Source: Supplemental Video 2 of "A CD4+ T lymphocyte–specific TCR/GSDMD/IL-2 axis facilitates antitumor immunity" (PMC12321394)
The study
The authors work on gasdermin D (GSDMD), a protein whose cleaved N-terminal part can form pores in cell membranes and is best known for causing a lytic form of cell death, pyroptosis. They ask what GSDMD does in immune cells, including CD4+ T cells, using knockout mice, mouse tumour models and cultured T cells.

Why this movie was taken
It is one of a pair that follows the shape of activated CD4+ T cells with and without GSDMD. The text lists this one as the knockout; the partner movie shows wild-type cells. CD4+ T cells were isolated from Gsdmd–/– mice, activated in culture with anti-CD3/CD28 for 24 h, then filmed live for about 2 h. It is a single transmitted-light, greyscale view with no fluorescent marker. The printed clock runs from 0 to 2 h 12 min 38 s, about 23 s per distinct frame. No scale bar is visible in the frames seen, and the genotype is not printed on them.

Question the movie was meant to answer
What do activated CD4+ T cells lacking GSDMD look like over about two hours, and do their shape, size or integrity change?

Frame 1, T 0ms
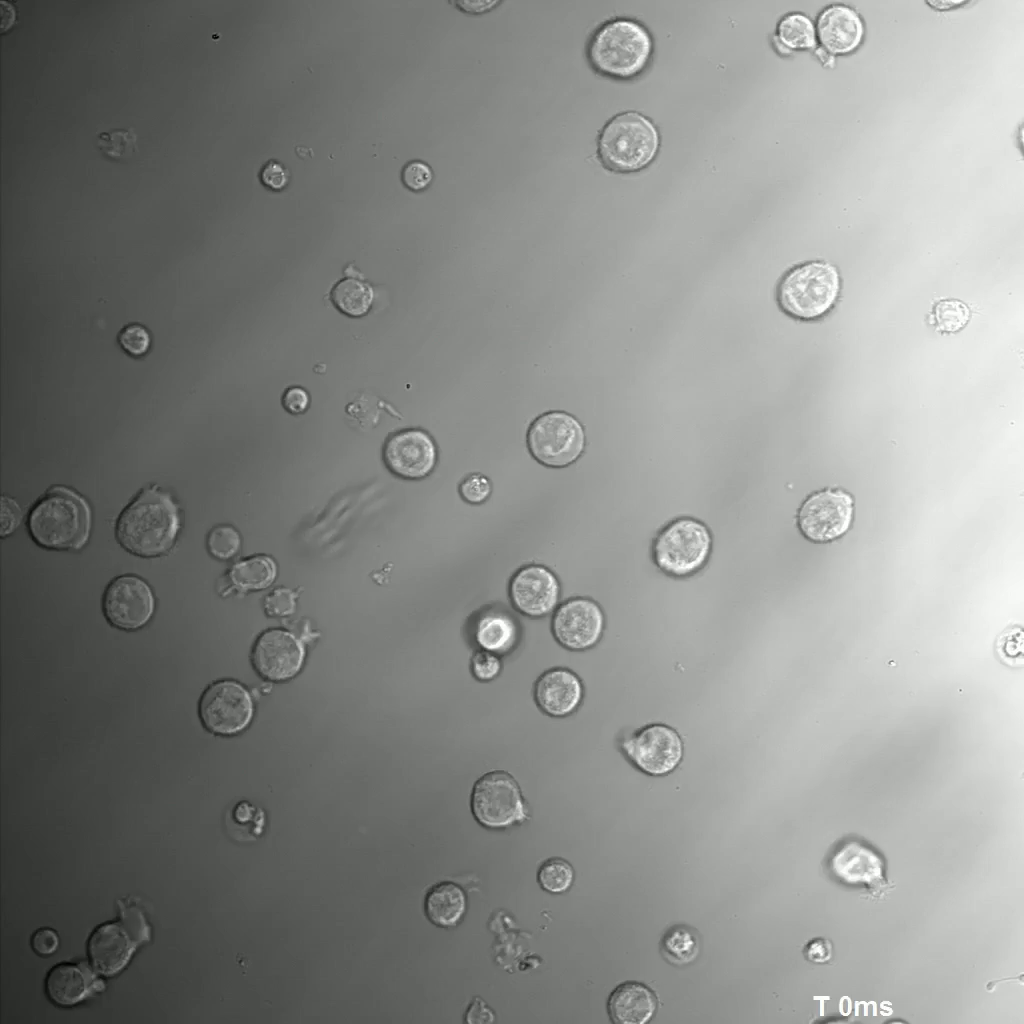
These are mouse CD4+ T cells, said by the text to lack GSDMD, a day into activation. Anti-CD3/CD28 engages the T-cell receptor and its costimulator together; in T cells generally this drives metabolic and biosynthetic growth, turning a small resting lymphocyte into a large blast, with first divisions usually following after about a day. GSDMD normally stays inactive until proteases, classically inflammatory caspases, release its N-terminal part, which assembles into plasma-membrane pores. Extensive pores let in ions and water, so a cell swells and lyses; limited pores can be repaired or release cargo without death. The knockout closes that route but leaves apoptosis and other gasdermins available, so the movie asks whether blasts hold their shape, size and integrity without it.

The culture is already mixed. Many cells are blasts, up to about twice as wide as the smallest cells, with crisp borders and textured interiors that suggest intact membranes. Several are polarized, drawing out a pointed, frayed tail that resembles a uropod, as in motile T cells. The small round cells could be poorly activated or shrunken and dying, and the ragged granular remnants are probably cells that died before filming. One frame cannot show rates, and transmitted light cannot reveal pores themselves.

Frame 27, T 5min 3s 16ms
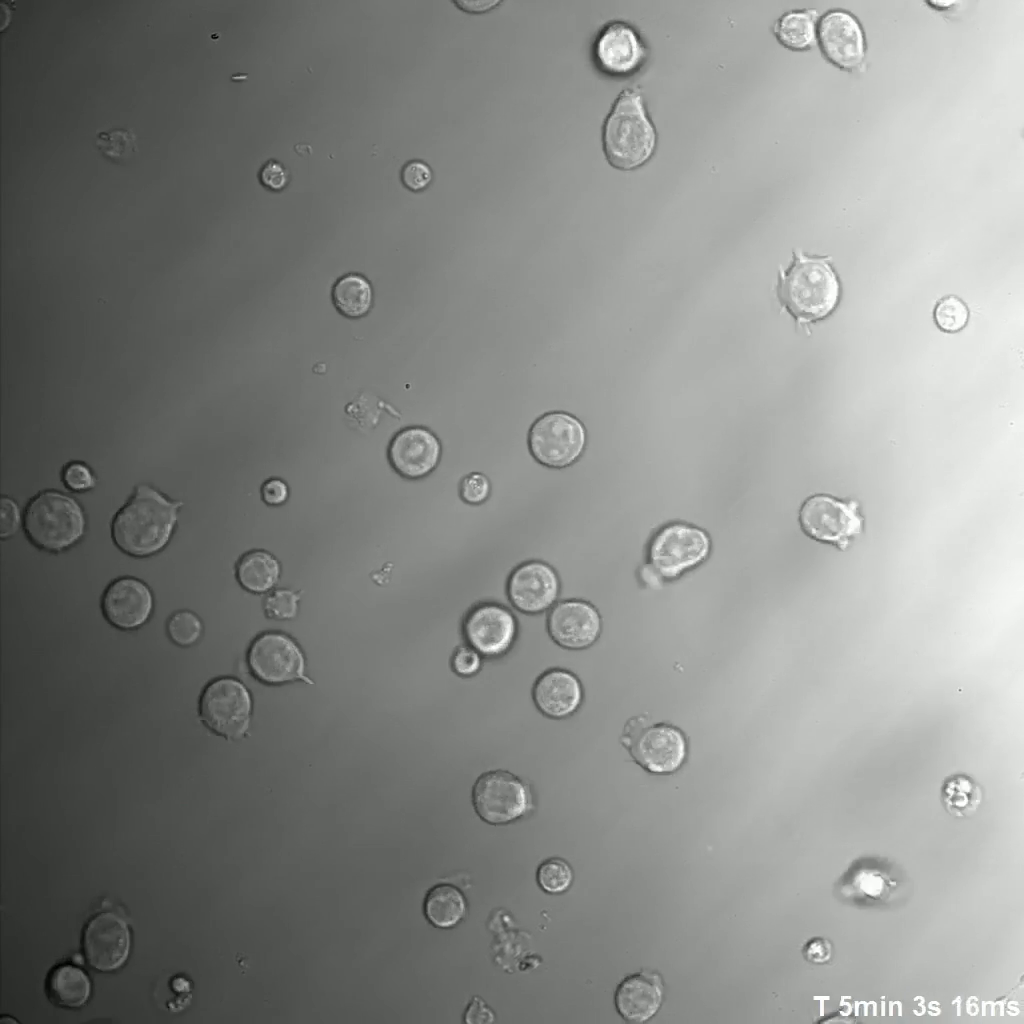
The activated T cells are reshaping their surfaces within tens of seconds, so the cytoskeleton works without GSDMD. One blast pushes out a blunt protrusion, pulls back to nearly round, then protrudes on different sides; a neighbour in the upper field turns pear-shaped, and another, round for most of the interval, sprouts pointed projections. This speed and reversibility probably reflect actin polymerisation pushing the membrane out and actomyosin contraction drawing it back. That corrects my uropod reading: a stable rear should keep its side, whereas many of these tails switch sides and are better called transient protrusions.

The blasts barely travel, perhaps because protrusions find little traction on this surface. Several small round cells slide steadily the same way, more like passive drift than crawling.

No followed blast swells and bursts. The very bright, blurred cell had been spindle-shaped less than a minute earlier, so it has probably rounded up or lifted out of focus; death isn't established.

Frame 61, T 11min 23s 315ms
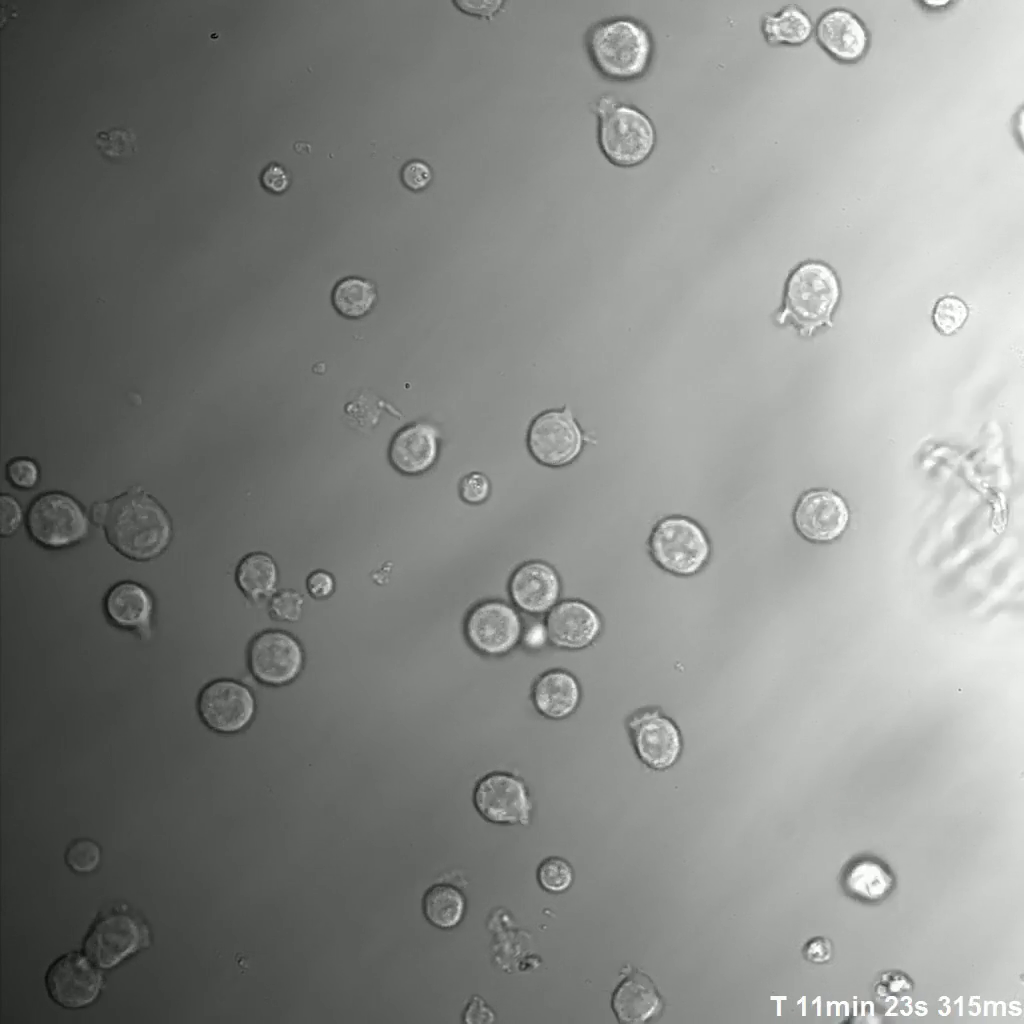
The GSDMD-lacking blasts keep cycling between protrusion and rounding without losing integrity. Two neighbours right of centre push out ruffles or blunt lobes on changing sides, then end nearly smooth and round; another to their lower left also reshapes repeatedly but keeps a ruffled edge. Rounding is therefore a reversible phase here, not a sign of death, and probably reflects shifting balance between actin-driven protrusion and cortical contraction.

The very bright cell repeatedly extends and withdraws a lobe, so it is probably alive. A blast near the top looks wider than before but keeps a sharp border and textured interior. Settling into focus probably explains this, though modest swelling can't be excluded.

Most drifting small cells still share one heading. The clear exception has lain against the cluster's left blast since the first frame; it now travels around that blast's edge, roughly against the drift, and ends between three blasts. Flow alone cannot explain this, so contact with its neighbours, through adhesion, pulling or crawling, might move it. The folded material at the right appears where no cell had been, so it isn't evidence of local lysis.

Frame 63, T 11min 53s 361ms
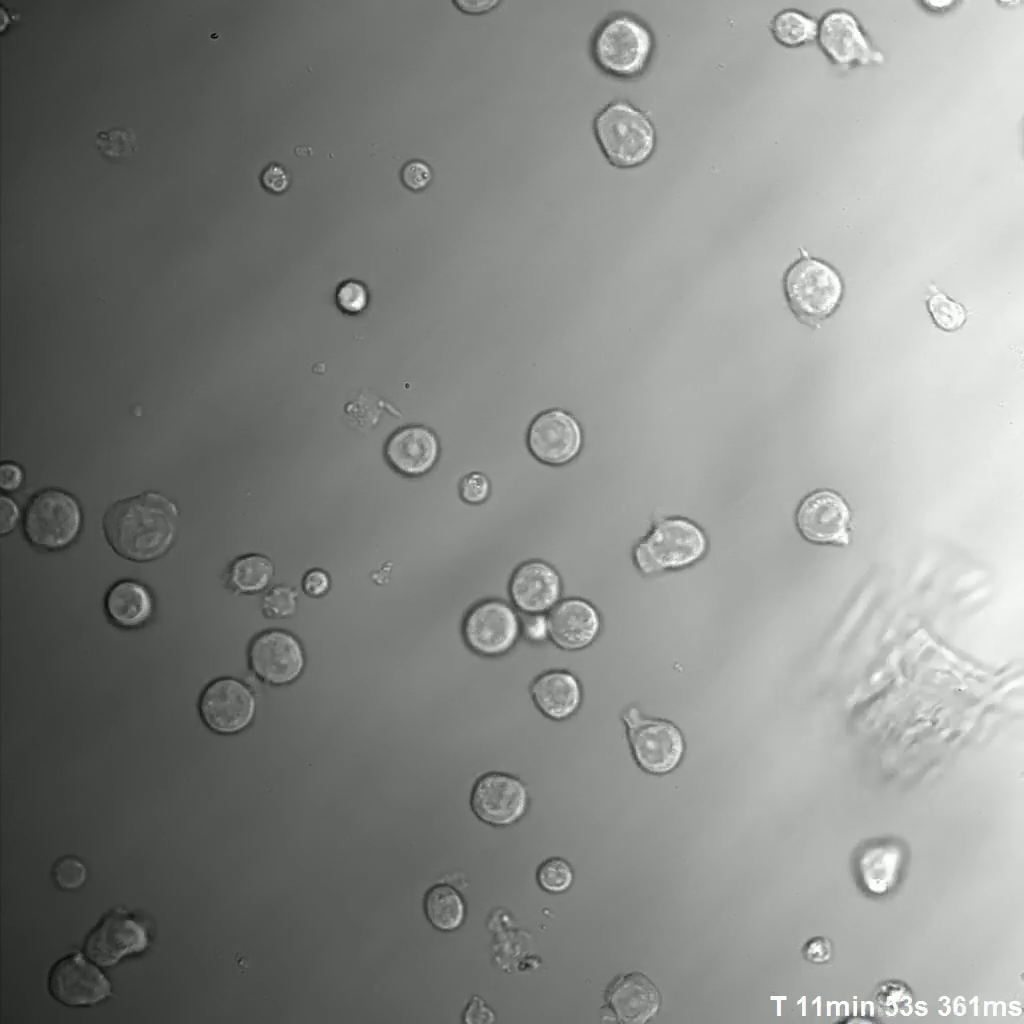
The GSDMD-lacking blasts protrude and retract out of step with one another, which suggests each cell's own cortex sets the timing rather than a shared disturbance. In about 30 seconds, the smooth blast right of centre forms a broad lobe behind a constriction, and its neighbour sprouts a pointed projection. The cell to their lower left gathers its ruffle into a narrow tail on the same side, so protrusions can persist briefly as well as switch sides. Meanwhile several others withdraw their tails or spikes and become smooth, probably as cortical tension pulls membrane back in.

A small cell in the upper left abruptly looks narrower, with a bright centre and dark rim. It may have contracted or lifted from focus; this is fast for apoptotic shrinkage, so its fate is open. The large pale blast at the left keeps a continuous but folded outline, and spreading or swelling cannot be separated here. No blast visibly bursts, and the folded material drifts on, supporting floating debris.

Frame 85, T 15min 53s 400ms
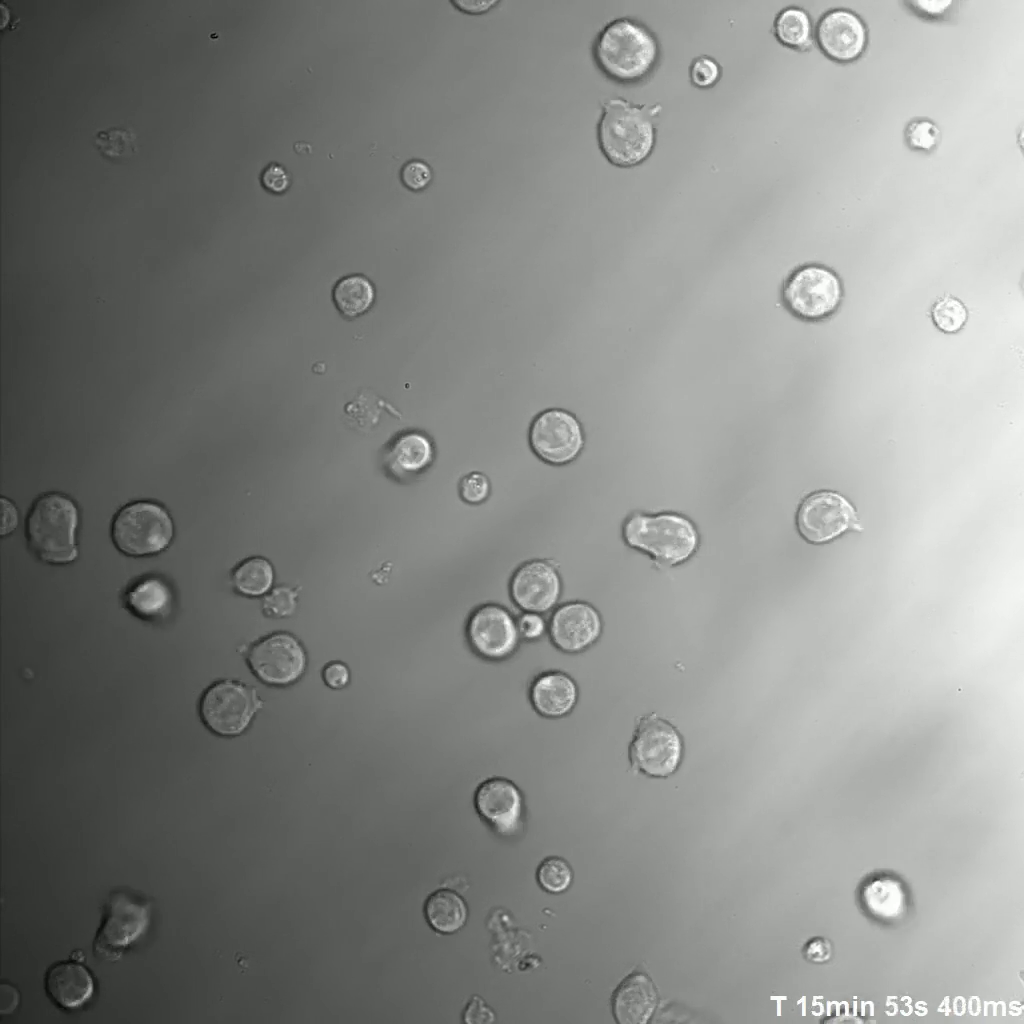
Two ambiguous cells recover their form here, which argues against early lysis. The large pale blast at the left, left open between spreading and swelling, draws in its folds, narrows and becomes smooth and sharply bordered; reversible spreading, perhaps with a focus shift, fits better than progressive swelling. The upper-left small cell that narrowed abruptly pushes out a lobe, then widens again with a textured interior, so apoptotic shrinkage is unlikely.

The GSDMD-lacking blasts still remodel without committing to a front. One right of centre stretches into an irregular, branched shape, pulls that into a pointed tail, rounds, then forms a new lobe. Its lower neighbour's protrusion appears on different sides of the cell, probably because actin activity and weak points in cortical tension keep shifting.

Two other blasts acquire bright, blurred lobes, probably membrane bulging out of the focal plane. The folded debris drifts out of view, while the three-blast cluster keeps its small central cell, suggesting contact or trapping.

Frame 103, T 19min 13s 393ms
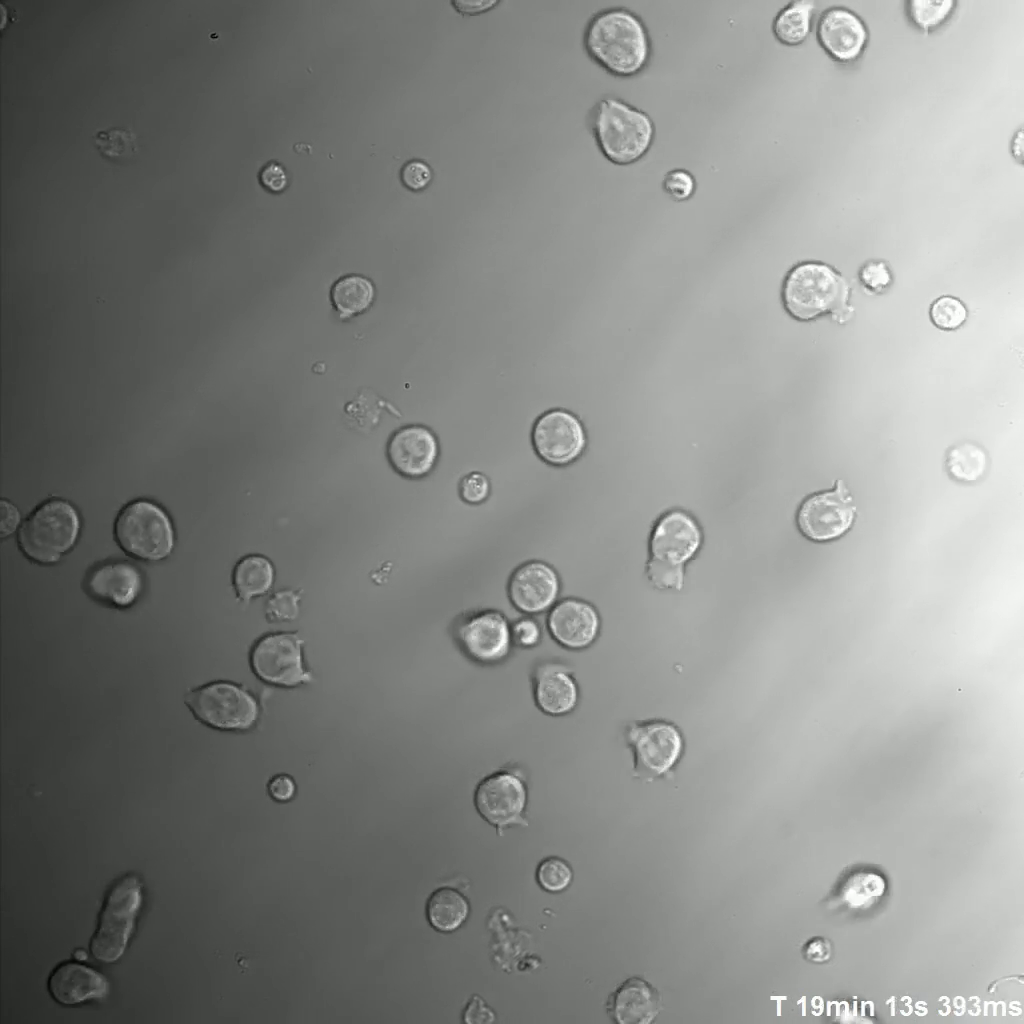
The GSDMD-lacking blasts go on cycling between spreading and contraction, and none visibly bursts. The blast right of centre withdraws its lobe, stays nearly round for about a minute, then extends a thin sheet behind a narrow neck from a different side. One of the two left-hand blasts turns wide and folded, compact, wide again, then smooth and oval. Lytic swelling would not be expected to reverse like this, so its footprint is probably changing more than its volume. The blurred-lobe blast left of the central cluster also returns to a sharp, round outline.

The blurred lower-left blast resolves into a waisted cell. For much of the interval it is sharp at one end only: a small lobe stays in focus beside its neighbour while the rest of the body leans out of focus. A cell partly lifted from a narrow contact fits this better than division, though neither is proven.

Three small cells and a pale newcomer move steadily in roughly the same direction while other small cells stay put. This strengthens passive drift for those four: probably flow carrying unattached cells, while the blasts and stationary small cells are anchored or settled.

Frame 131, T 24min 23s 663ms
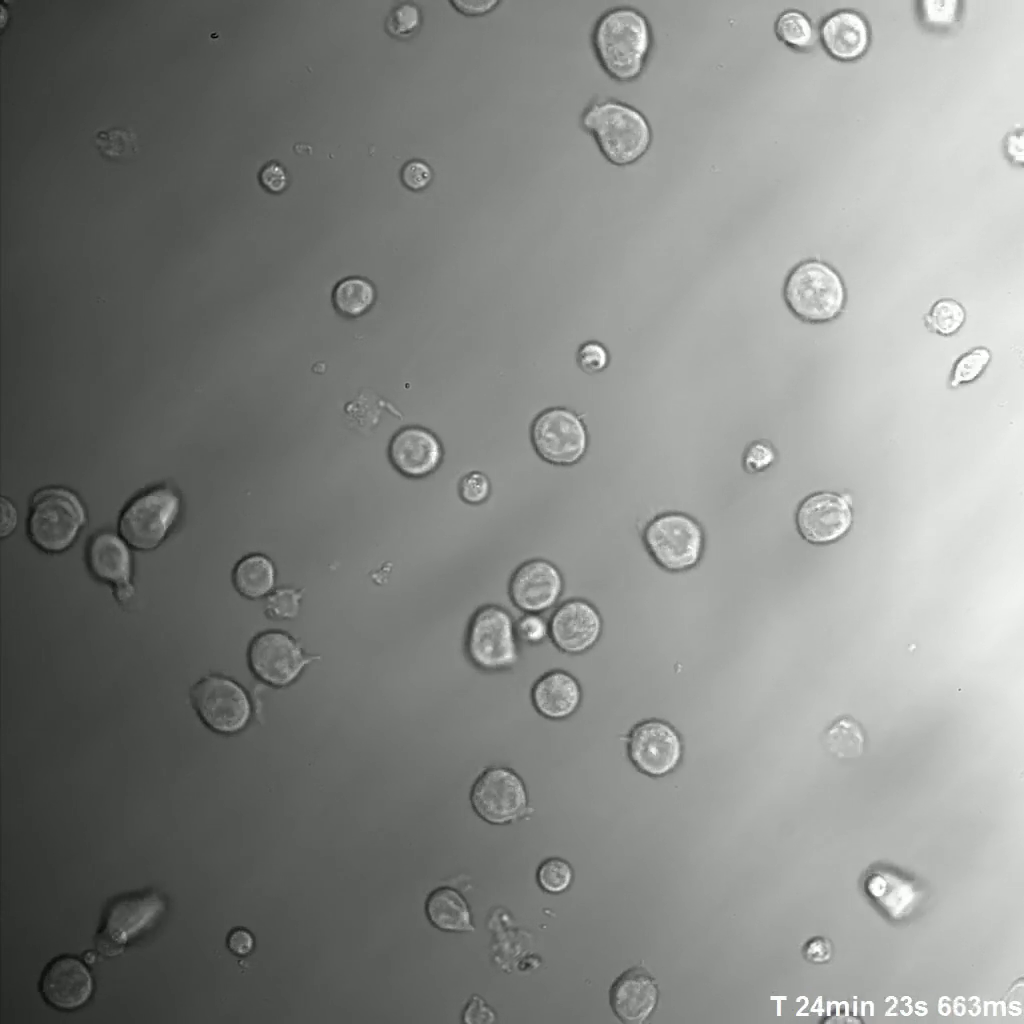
The GSDMD-lacking blasts still alternate between protrusion and cortical retraction, and none visibly bursts. The blast below and right of the central cluster gives the clearest test: within about a minute it turns from ruffled to compact, bright and blurred, then by 40 seconds later is textured and ruffled again. It forms a thin sheet and a pointed lobe before ending nearly round. Such a rapid return suggests transient rounding or lifting from focus, not death. The upper-right blast withdraws its ruffle to become round, with no obvious growth of its main body, as expected if surface membrane is being redistributed without lytic swelling.

The waisted lower-left cell keeps its small sharp lobe beside its neighbour while the blurred body bends and swings around it. It forms no second daughter, which weakens division and favours a living cell pivoting on a narrow contact with the surface.

The small cells and pale newcomer keep drifting together past stationary blasts, supporting passive transport. The newcomer's faint border could mean damage or defocus, but it arrived that way. Another newcomer becomes spindle-shaped while drifting, so being carried doesn't preclude active reshaping.

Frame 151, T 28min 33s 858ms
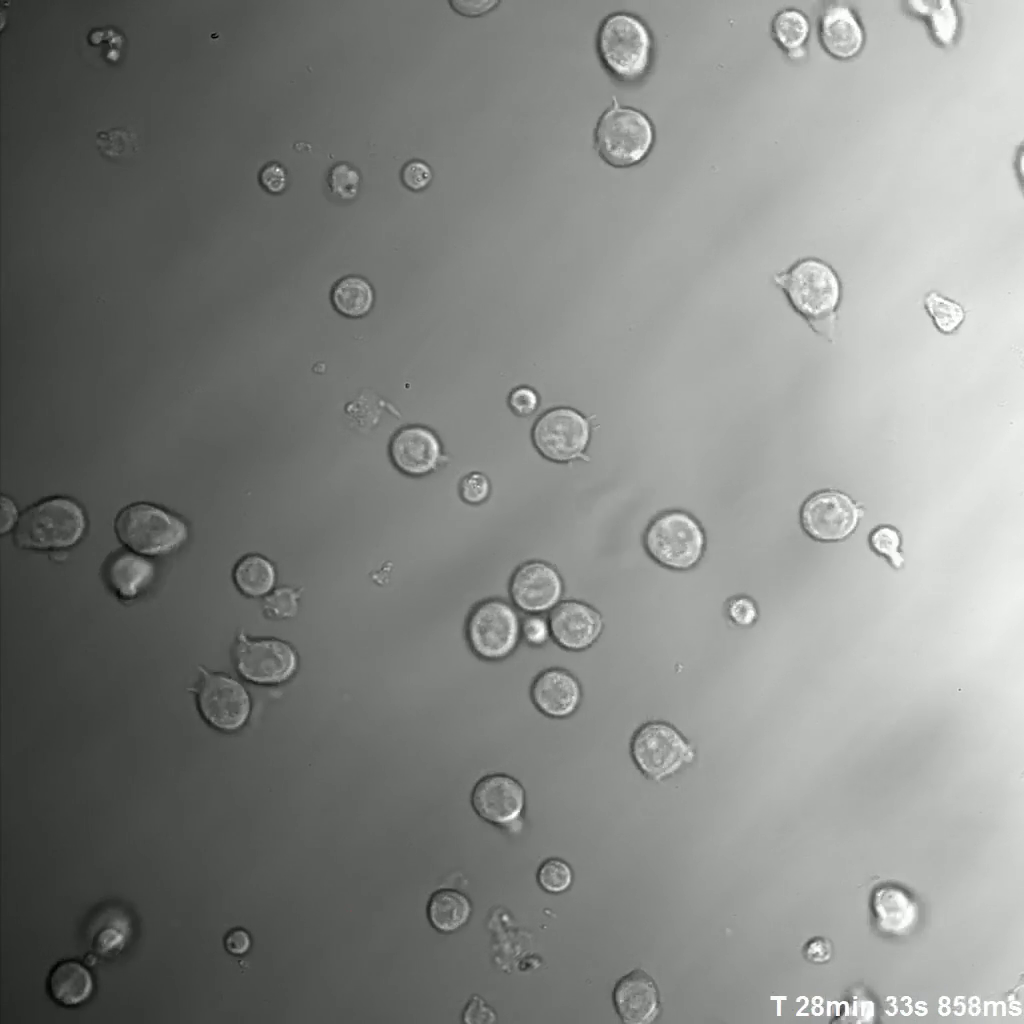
The drifting small cells now show an active surface, which weakens my first guess that small cells here are mostly poorly activated or dying. The clearest is the spindle-shaped one: it turns compact, then extends a waisted tail, all while passing an anchored blast, probably by actin assembly and contraction. Another, crossing right of the central cluster, goes from knobbly and star-shaped to nearly round within about two minutes; protrusion and retraction or blebbing could each do this. Cells carried along share a heading at different speeds, around half to two-thirds of a blast width per minute, perhaps because they sit at different heights in the flow. A lobed small cell drifts in near the top and stops between two stationary ones, so a drifting cell can catch on the surface or settle.

The blasts keep cycling. The one right of centre grows projections at opposite ends and is smooth again within about a minute, while the left member of the cluster replaces its angular base with a round outline. No followed blast bursts. The waisted lower-left cell turns compact, stretches, then rounds and blurs above a small sharp base, still without visible daughters; partial lifting is likely, but its fate is open. The pale newcomer leaves intact in outline, and a lobed, possibly apoptotic body drifts in already misshapen.

